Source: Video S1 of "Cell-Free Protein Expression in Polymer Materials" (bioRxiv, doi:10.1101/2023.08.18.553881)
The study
The authors embed freeze-dried cell-free protein synthesis (CFPS) reactions, made from E. coli lysate plus reagents for protein synthesis, in plastics, and test what the reactions do when water is added. There are no living cells.

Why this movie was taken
It belongs to a set of four films carrying no DNA, sfGFP DNA, mRuby DNA or both; this one is the no-DNA control. CFPS powder was crushed into PLGA polymer dissolved in acetone, a 10 µL drop was cast in a glass-bottomed chamber well and dried, then covered with 200 µL water and kept at 37°C. The single view is a tiled image of the whole film (10x objective, inverted microscope), merging DIC (grey), the green channel used for sfGFP (labelled suGFP) and the red channel used for mRuby (labelled AF568). This film has no template for either protein. 25 frames, one per hour; the printed clock runs from about 2 min to 24 h 2 min. Scale bar 500 µm.

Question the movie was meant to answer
How do the film's appearance and its green and red signals behave over 24 h in water when no DNA is supplied?

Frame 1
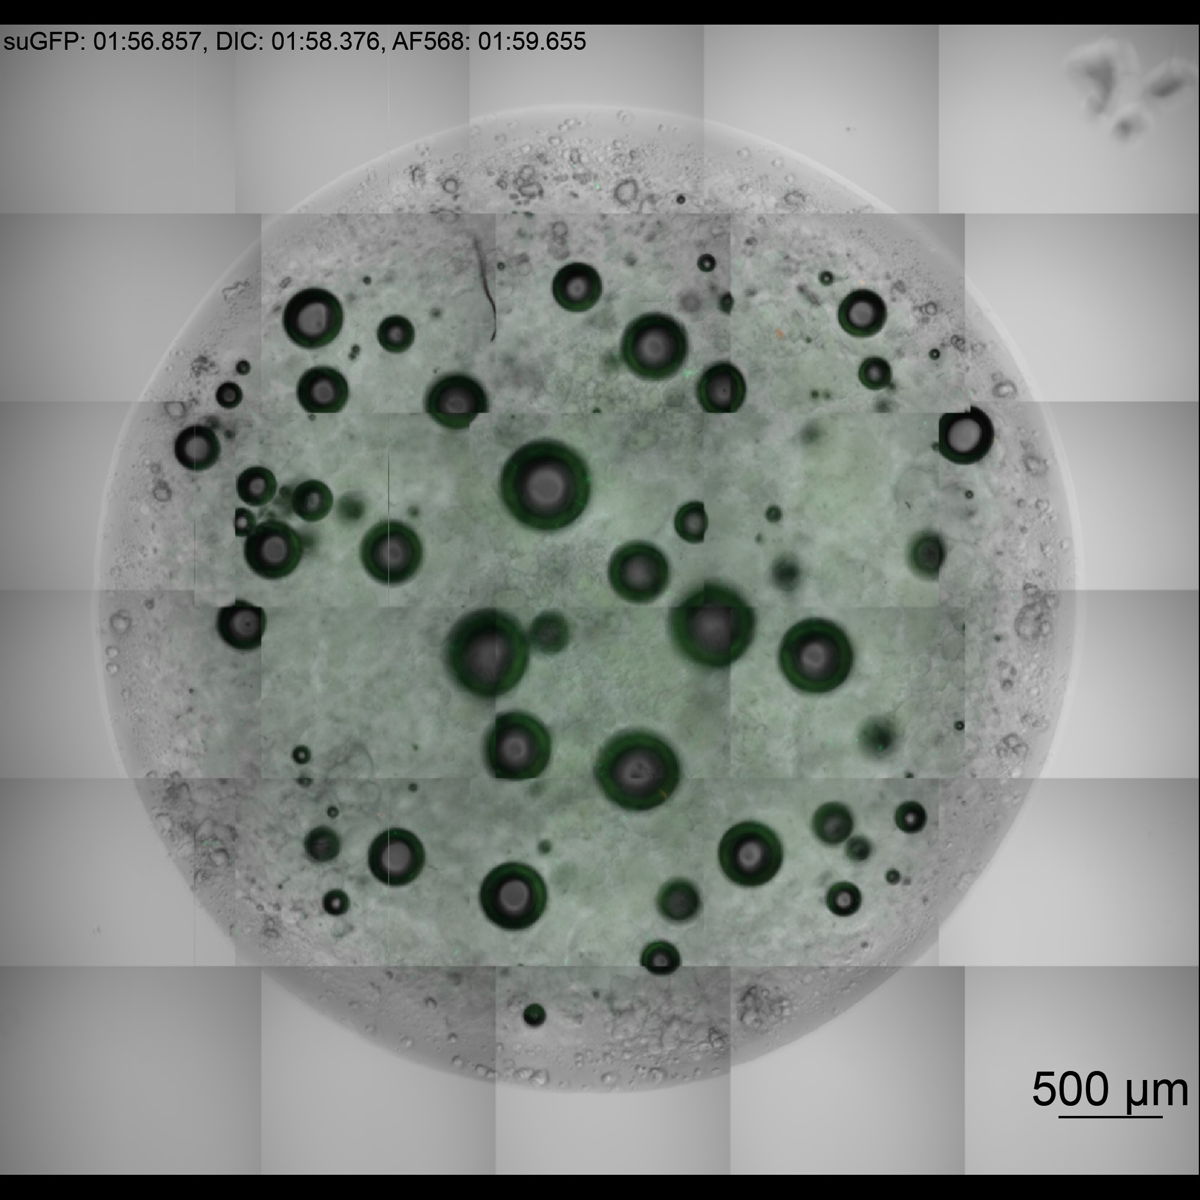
The film is a cell-free system: an E. coli lysate, which supplies ribosomes, tRNAs, translation factors and metabolic enzymes, freeze-dried with the reagents for protein synthesis and locked as powder in a PLGA disc about 4.7 mm across. While dry, its enzymes are idle because little can diffuse. Water should dissolve the grains and let the parts meet, so that RNA polymerase copies a DNA template and ribosomes translate the message. Here neither sfGFP nor mRuby has a template, so hydrated machinery may burn energy and turn over residual nucleic acids but should make neither reporter. The control therefore asks what signal and structural change come from lysate, polymer and water alone.

About two minutes into the recording, the film is intact with a sharp edge. Cloudy material, probably embedded powder, fills its centre, and the clearer margin holds small rounded bodies that may be grains or pores already taking up water. The thick dark rings with bright centres are probably trapped gas bubbles. A weak, diffuse sfGFP-channel signal already covers the powder-rich centre; without template, and this early, it is background, plausibly lysate flavins or polymer autofluorescence. It looks stronger in the rings partly because the DIC is dark there. The mRuby channel seems to carry a fainter haze over the same centre, plus isolated specks; signal in both channels at once suits broad autofluorescence better than a single reporter.

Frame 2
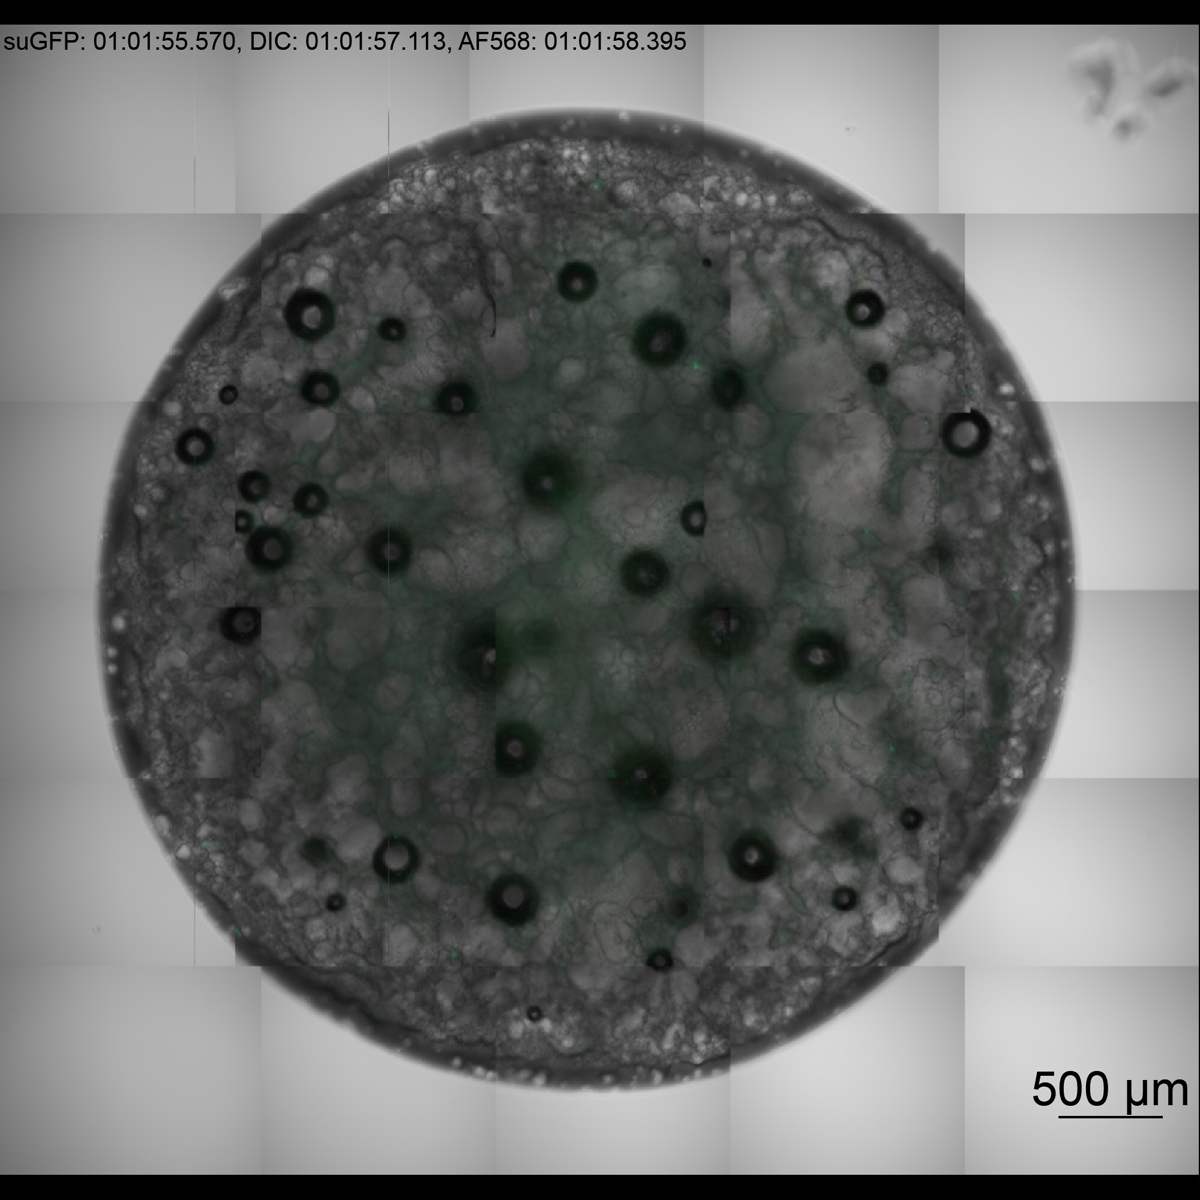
Within the first hour, water has got into the film and rebuilt its interior. Pale, rounded compartments, small and crowded near the margin and up to several hundred micrometres wide further in, now pack the once hazy disc. Most likely the salts, amino acids and other solutes in each powder grain draw water in by osmosis, and the PLGA, softened by water, warmth and perhaps leftover acetone, yields around the growing pockets. The many new polymer-water boundaries scatter light, which would explain the darkening. The outer diameter has barely changed, so the remodelling is mainly internal.

Most ringed bodies have shrunk and a few small ones are nearly gone, which supports gas bubbles dissolving or being squeezed.

The sfGFP-channel haze is weaker, lingering mainly centrally and between compartments. Without template this is still background, perhaps diluted, leaching out or hidden by scattering. The mRuby channel shows no rise. Hydration alone therefore reshapes the film without producing reporter-like signal so far.

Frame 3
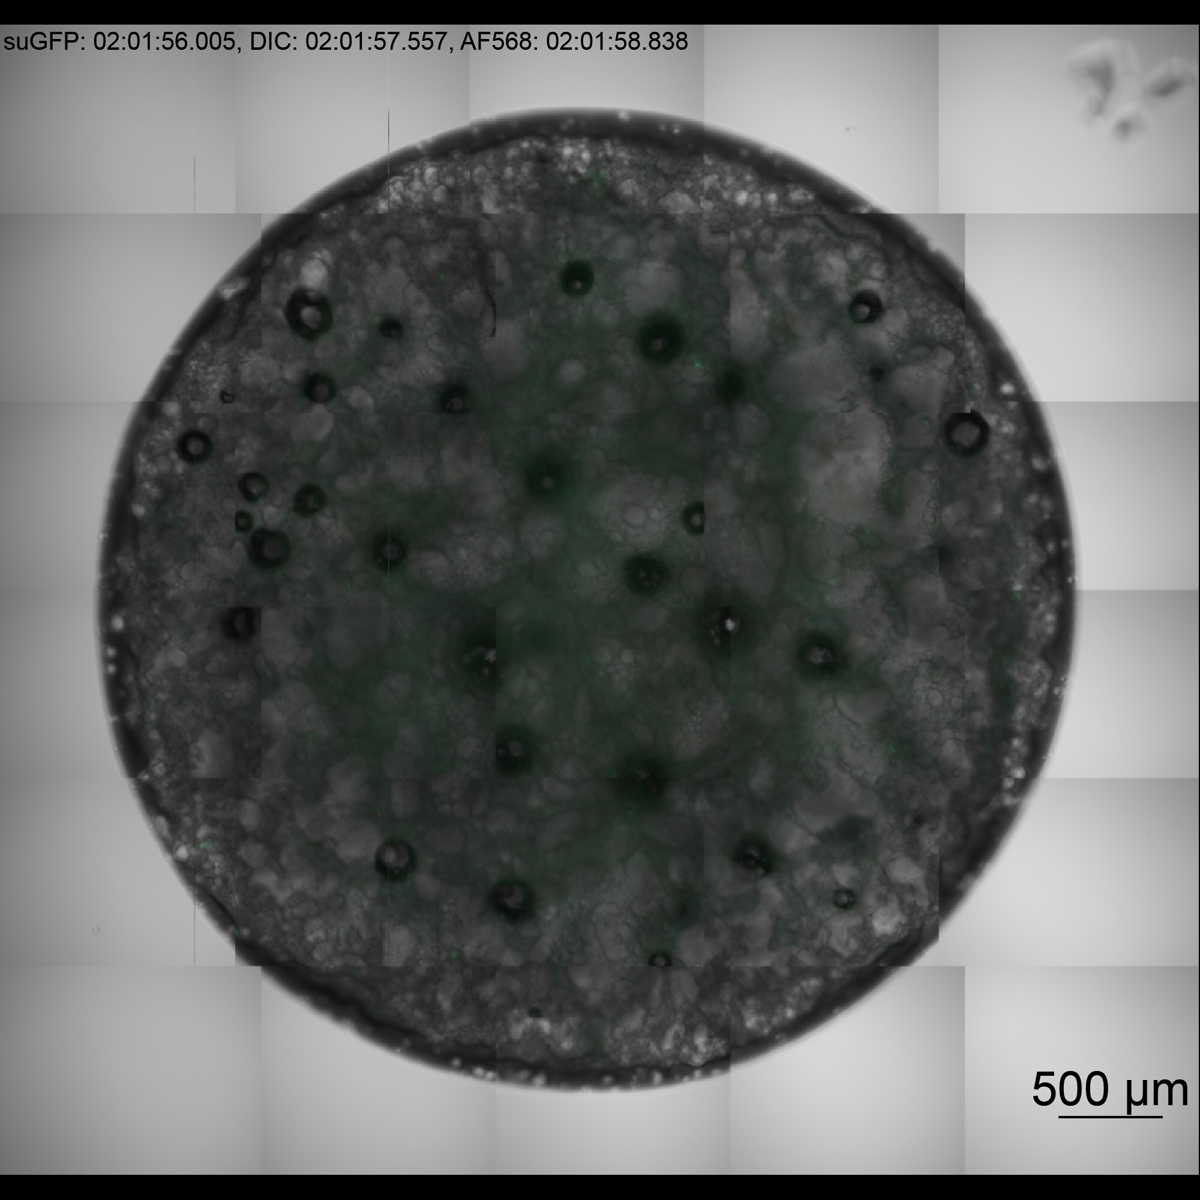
The film's fast remodelling has largely given way to slow settling. The large pale compartments keep nearly the same positions and outlines as an hour ago, and the outer diameter is unchanged, so most of the osmotic swelling probably happened in the first hour. As solutes dilute or leak out, the pull on water should fall until the softened PLGA walls can resist it. The interior is somewhat darker and its boundaries less crisp, which could reflect fine water-filled pores forming in the polymer and scattering more light.

The probable gas bubbles are still being lost: many rings are smaller or thinner, and several of the smallest have almost vanished. Small bubbles going first fits dissolution, because their higher internal pressure drives gas out faster.

The sfGFP-channel haze remains weak and seems slightly more even, perhaps as soluble lysate fluorophores spread. The mRuby channel shows no rise. Two hours of hydration have therefore given no reporter-like signal, as expected without template, though this cannot show whether the translation machinery is active.

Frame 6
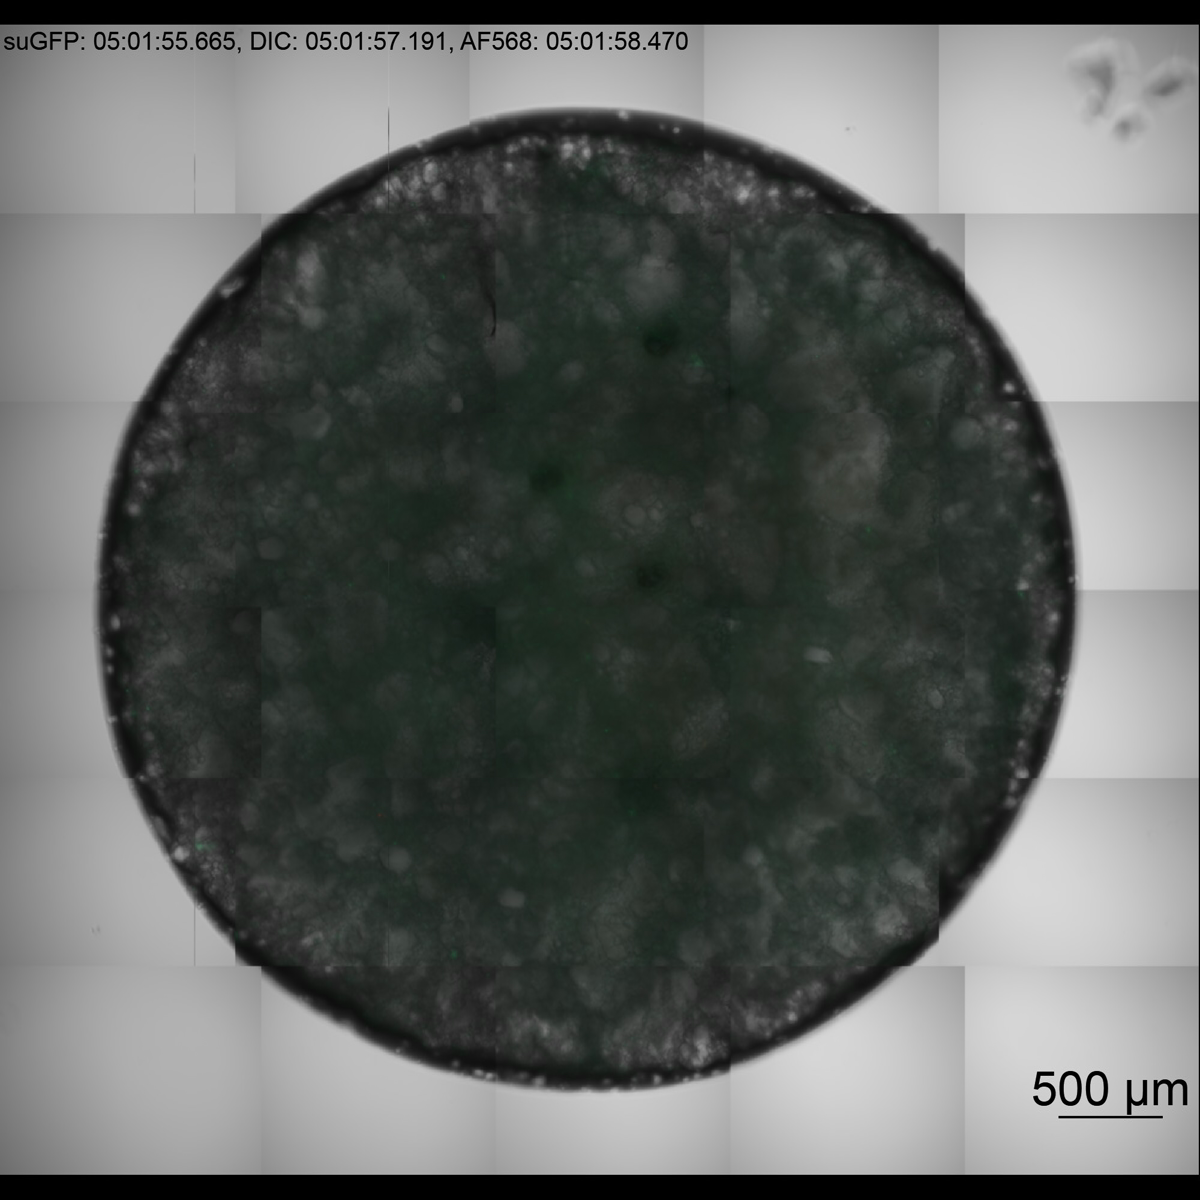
The film is replacing its trapped gas with liquid while its polymer continues to turn cloudy. Nearly all the dark rings disappear progressively over these three hours, some becoming lopsided first. Pale, rounded bodies remain at several of their sites, including that of the large ring near the margin. This favours gas dissolving and water or dissolved lysate filling the cavity, over my earlier alternative that softened PLGA squeezed it shut. The few dark spots left lie mostly toward the centre, where gas probably has farther to diffuse out.

The large compartments stay in place but fade into a darker interior, and the outer diameter holds. Fine pore formation in the hydrated PLGA could scatter more light without further swelling.

The sfGFP-channel haze looks more even and reaches closer to the margin, probably through spreading lysate fluorophores, though the darker DIC also makes it easier to see. It is still background, since no template is present, and the mRuby channel shows no clear rise.

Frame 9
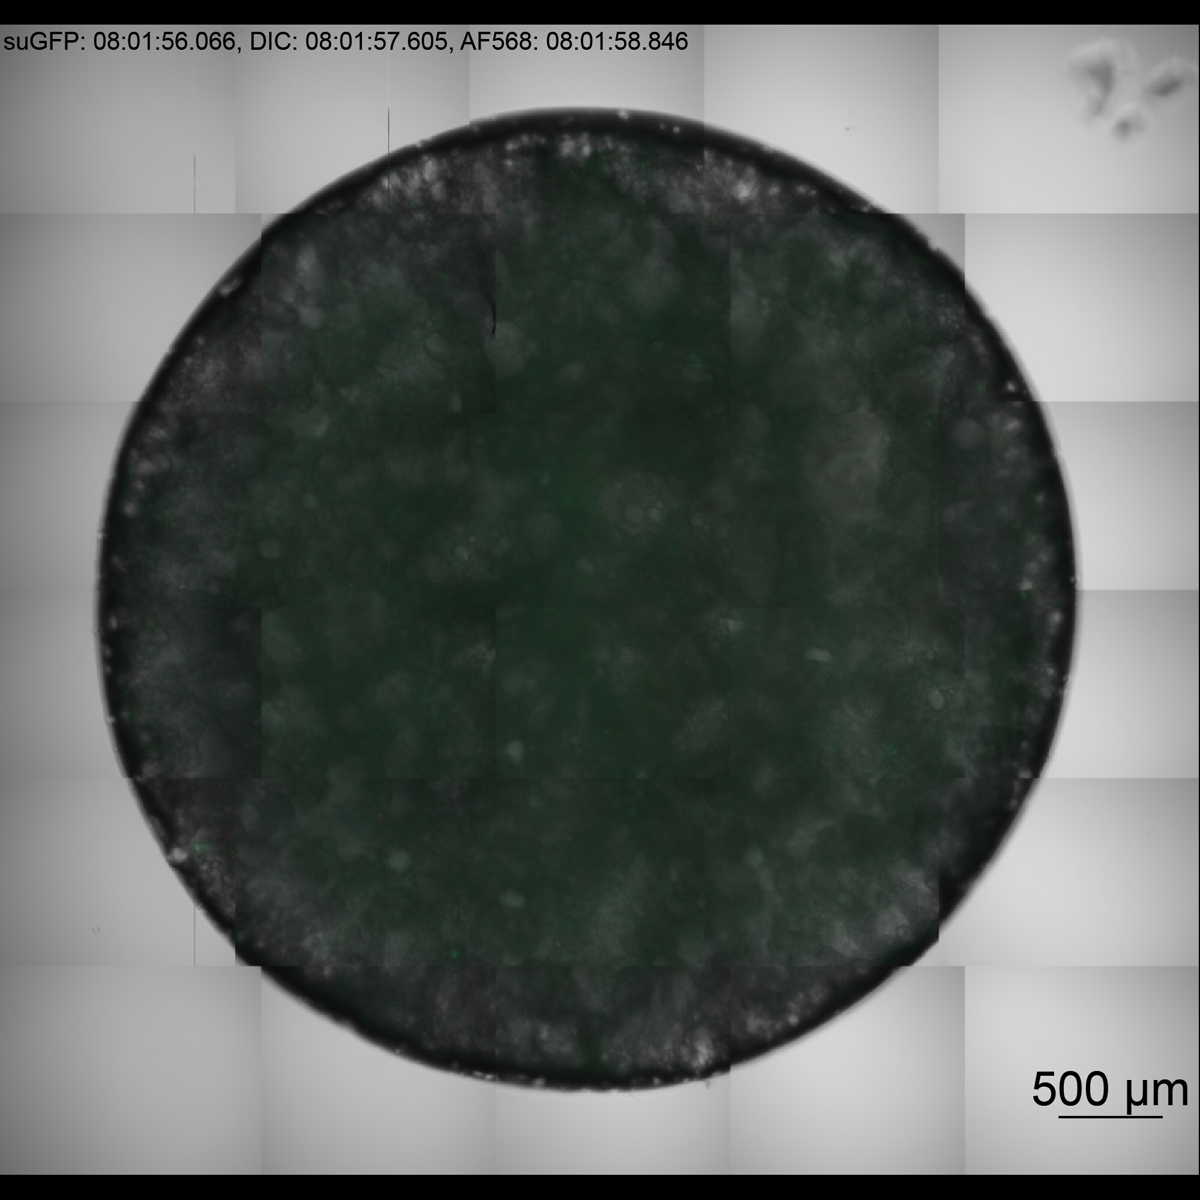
The film loses its last trapped gas while its sfGFP-channel background begins to climb. Of the three dark spots left near the centre, one is gone by about six hours and the other two by seven. That order, margin first and centre last, fits gas dissolving and diffusing out through wet polymer. One of these last spots leaves a small pale body in its place, and at another central site, where the ring had faded earlier, a bright rounded body appears at six hours and stays. Central bubbles, like those near the margin, therefore probably refill with liquid at least in part; where nothing pale follows, the cavity may have closed or be hidden by the cloudy film.

The large compartments hold their positions while their edges soften further, and the outer diameter stays almost fixed, so the main osmotic swelling has probably ended and the PLGA is still slowly clouding.

The sfGFP-channel haze grows by roughly a third in the core and also rises outside it, while the DIC dims only slightly, so unmasking is unlikely to explain it. With no template, this cannot be taken as sfGFP; lysate flavins spreading, or becoming oxidised as metabolism runs down, could explain it. The mRuby channel shows no rise.

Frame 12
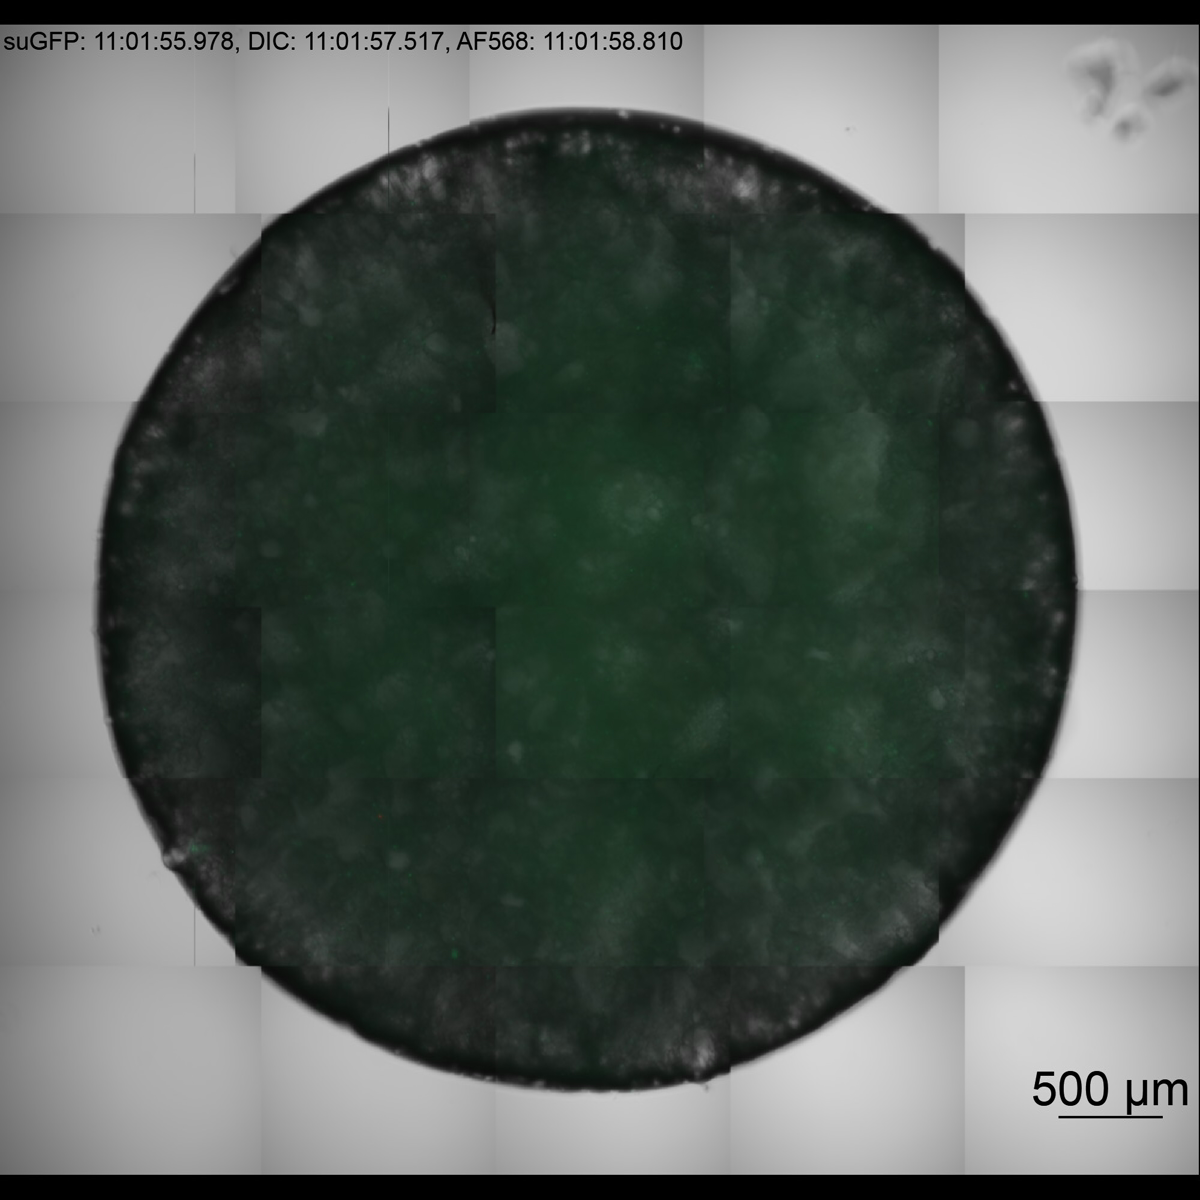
The film's background chemistry changes fastest in this interval, while the softened PLGA margin starts to give way at two points. The sfGFP-channel haze strengthens by about two thirds in the powder-rich core from eight to eleven hours and less elsewhere, while the outer rim stays dark and the mRuby channel shows no clear rise.

This weakens my idea that fluorophores are only spreading, which should even out the signal rather than raise the centre most; the central DIC also darkens too little to unmask it. More likely, retained lysate becomes more fluorescent. Flavins emit in this band, near 515 to 530 nm (PMC10733979), and fluoresce when oxidised, so they could brighten as metabolism runs down and consumes less oxygen. The rim may have leached its soluble contents into the water, or simply hold less powder. Changing scatter or trace template contamination cannot be excluded, and tile-to-tile shading makes regional comparison rough.

Two pale pockets lying just inside the margin begin to push through the outline, each standing out by less than 20 µm at eleven hours. Fluid in them is probably stretching the softened wall. Elsewhere the compartments keep their positions and the diameter barely changes, so general swelling is not needed for the rise. A no-template film therefore has a drifting sfGFP-channel baseline.

